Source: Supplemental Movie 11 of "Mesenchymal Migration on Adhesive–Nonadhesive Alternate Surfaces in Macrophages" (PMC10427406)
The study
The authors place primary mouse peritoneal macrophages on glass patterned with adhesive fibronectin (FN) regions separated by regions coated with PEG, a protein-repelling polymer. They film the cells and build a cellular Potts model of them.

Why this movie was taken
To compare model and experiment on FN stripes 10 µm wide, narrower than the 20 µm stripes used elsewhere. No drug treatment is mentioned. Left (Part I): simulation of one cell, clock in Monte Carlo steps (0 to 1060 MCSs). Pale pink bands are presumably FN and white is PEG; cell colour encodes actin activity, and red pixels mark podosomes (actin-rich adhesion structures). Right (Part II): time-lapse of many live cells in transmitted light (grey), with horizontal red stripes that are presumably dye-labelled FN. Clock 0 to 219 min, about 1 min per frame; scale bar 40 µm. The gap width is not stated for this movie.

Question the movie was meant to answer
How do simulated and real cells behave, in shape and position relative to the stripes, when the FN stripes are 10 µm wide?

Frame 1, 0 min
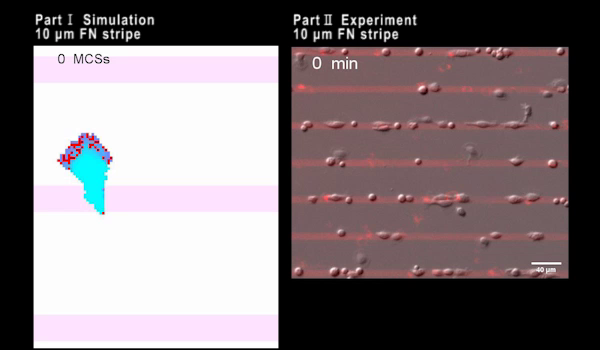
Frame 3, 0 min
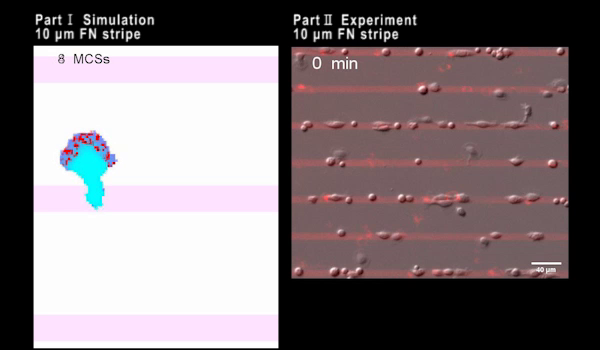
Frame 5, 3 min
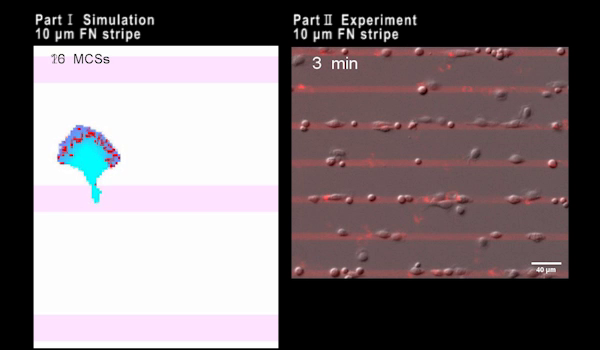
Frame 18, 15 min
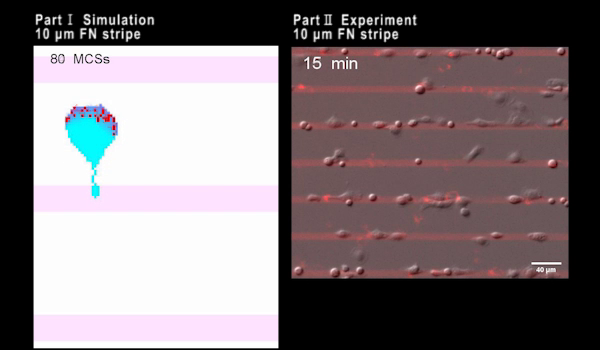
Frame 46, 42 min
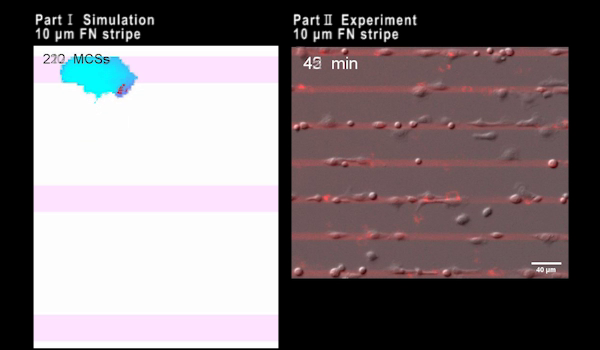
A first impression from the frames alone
Live macrophages progressively occupy PEG, so confinement by FN seems to weaken with time. Seen: at 0 min nearly all cells sit on stripes and the gap below the first stripe is almost empty. From roughly 60-90 min more cells lie in the gaps. Around 140-190 min most gaps hold several, including the one below the first stripe. I judged this by eye and did not count. Inference: the PEG may become adhesive as serum or cell-secreted matrix deposits, cells may become more motile after plating, or early crossers may condition the surface for later ones. A fixed-rule simulation includes none of these, so model and experiment could match early for one reason and late for another.

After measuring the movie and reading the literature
Macrophages spread into gaps, already plotted by authors
Macrophages that start on sticky stripes cover more of the repellent gaps over about three hours, but the authors already plot this rise, and three cells that could be followed still rounded up in the gaps late in the film, so nothing here shows the surface turning sticky.

What could not be tested comes first: the cause. The film has no stain for new matrix on PEG and there is no second 10 µm field, so everything about mechanism here is inferred.

What is seen: at the start nearly all macrophages sit on the fibronectin stripes, and three hours later the gaps are fuller. Cell area on PEG rose from 3.8% to 12.4% at 165-177 min while stripe coverage stayed nearly flat. There is no drift. Few objects appear from nowhere or from the side edges, although the rise is smaller, 1.8-fold, in the inner gaps 2-5. The rise is clear in 4 of 6 gaps, and coverage falls back to 8.4% by the end.

The idea that PEG turns adhesive and confinement weakens is not supported. In the authors' cell diagram for these stripes, about 27 of 56 confined cells first extend in the first 1.5 h, but only about 7 of the remaining 29 in the next 1.5 h, by my reading. Weakening confinement predicts the reverse, though a non-migrating subgroup could also explain it. In the one 23 h panel with 40 µm gaps, coverage rises over about 8 h and then stays level; in the 80 µm panel it falls. Three cells followed by eye went from spread to round inside the gaps, and untreated cells on pure PEG stay round for 300 min in Fig S2A. One cell in gap 3 is a counter-example: it stays spread mid-gap for most of about 36-198 min with no contact I can resolve.

The likeliest reading is filling from a seeded start. Cells attach for an hour, loose ones are washed away, and the population then moves towards a balance. Two results speak against the simplest form: area accelerates after about an hour and a logistic fits better than constant-rate filling, and the 20 µm control in Fig 3F is still rising at 180 min. Slow spreading or maturing motility probably adds to it; pixel change per cell rises.

The authors already plot the trend. Fig S7D gives about 6% rising to 48% of cells by 120 min and then level on 10 µm stripes, and the text gives a peak of about 36% in 3 h on 20 µm stripes. Their fixed-rule model includes detachment and re-adhesion. What is left is an area curve from one field. Staining PEG for new matrix at 3 h, and repeat fields, would settle it.

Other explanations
1. PEG becomes adhesive by serum or matrix deposition (about 8%). For: 10% FBS in culture medium; the spread cell in gap 3. Against: flat PEG coverage to 23 h in 1 panel; 3 cells rounding at 66-198 min; untreated cells on pure PEG stay round to 300 min in Fig S2A, as do drug-treated cells to about 6 h. Untested directly.
2. Early crossers condition a path (about 5%). For: uneven gaps and acceleration. Against: gaps 1, 2, 4 and 6 all decline from their peaks. Untested directly.
3. Cells become more motile after plating (about 35% as a contributor). This was one of the reader's own options. For: pixel change per cell pixel rises 6.5 to about 12 on PEG and 6.2 to 8.0 on FN. Against: it is not a velocity and shape and contrast also change; first extensions slow in Fig S7C.
4. Entry from outside or late settling (about 10% as the main cause). Against: few de novo objects, interior rise. For: total segmented area rises about 25%, and the rise is smaller in gaps 2-5, 1.8-fold, so some entry at top and bottom may contribute.
5. Drift, focus or display artefact (under 3%): no drift, stable brightness, flat FN coverage.

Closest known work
PMC10427406 (source, opened): same cells and pattern and apparently the same movie; it plots the fraction of cells extending. Left as new: only an area measure with a late decline and uneven gaps, in one field.
PMC7377449 (opened by passage): Dictyostelium on PEG-gel and glass stripes, 99 ± 1% of cells on glass (N = 1362), rarely crossing; same layout, opposite outcome, different cells.
PMC7511357 (not opened, abstract beginning only): T-Plastin helps protrusions bridge matrix gaps.
Five searches turned up no paper on PEG losing its repellence to macrophages over 3 h; they cover titles and abstracts only.

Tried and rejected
The first crop missed the top stripe and gap; redone with six gaps. An isolated-object classifier was too noisy to count detached cells, so I followed cells by eye. The constant-rate fit ran to its bound and gives no time constant. An earlier draft rested the rounding claim on one cell; it now rests on three, with the spread cell in gap 3 as a counter-example. A check failed on an import; checks named unopened folders. The supplement was first read in the same step that prepared the Movie 1 panels, before their measurement, so that test was not blind.

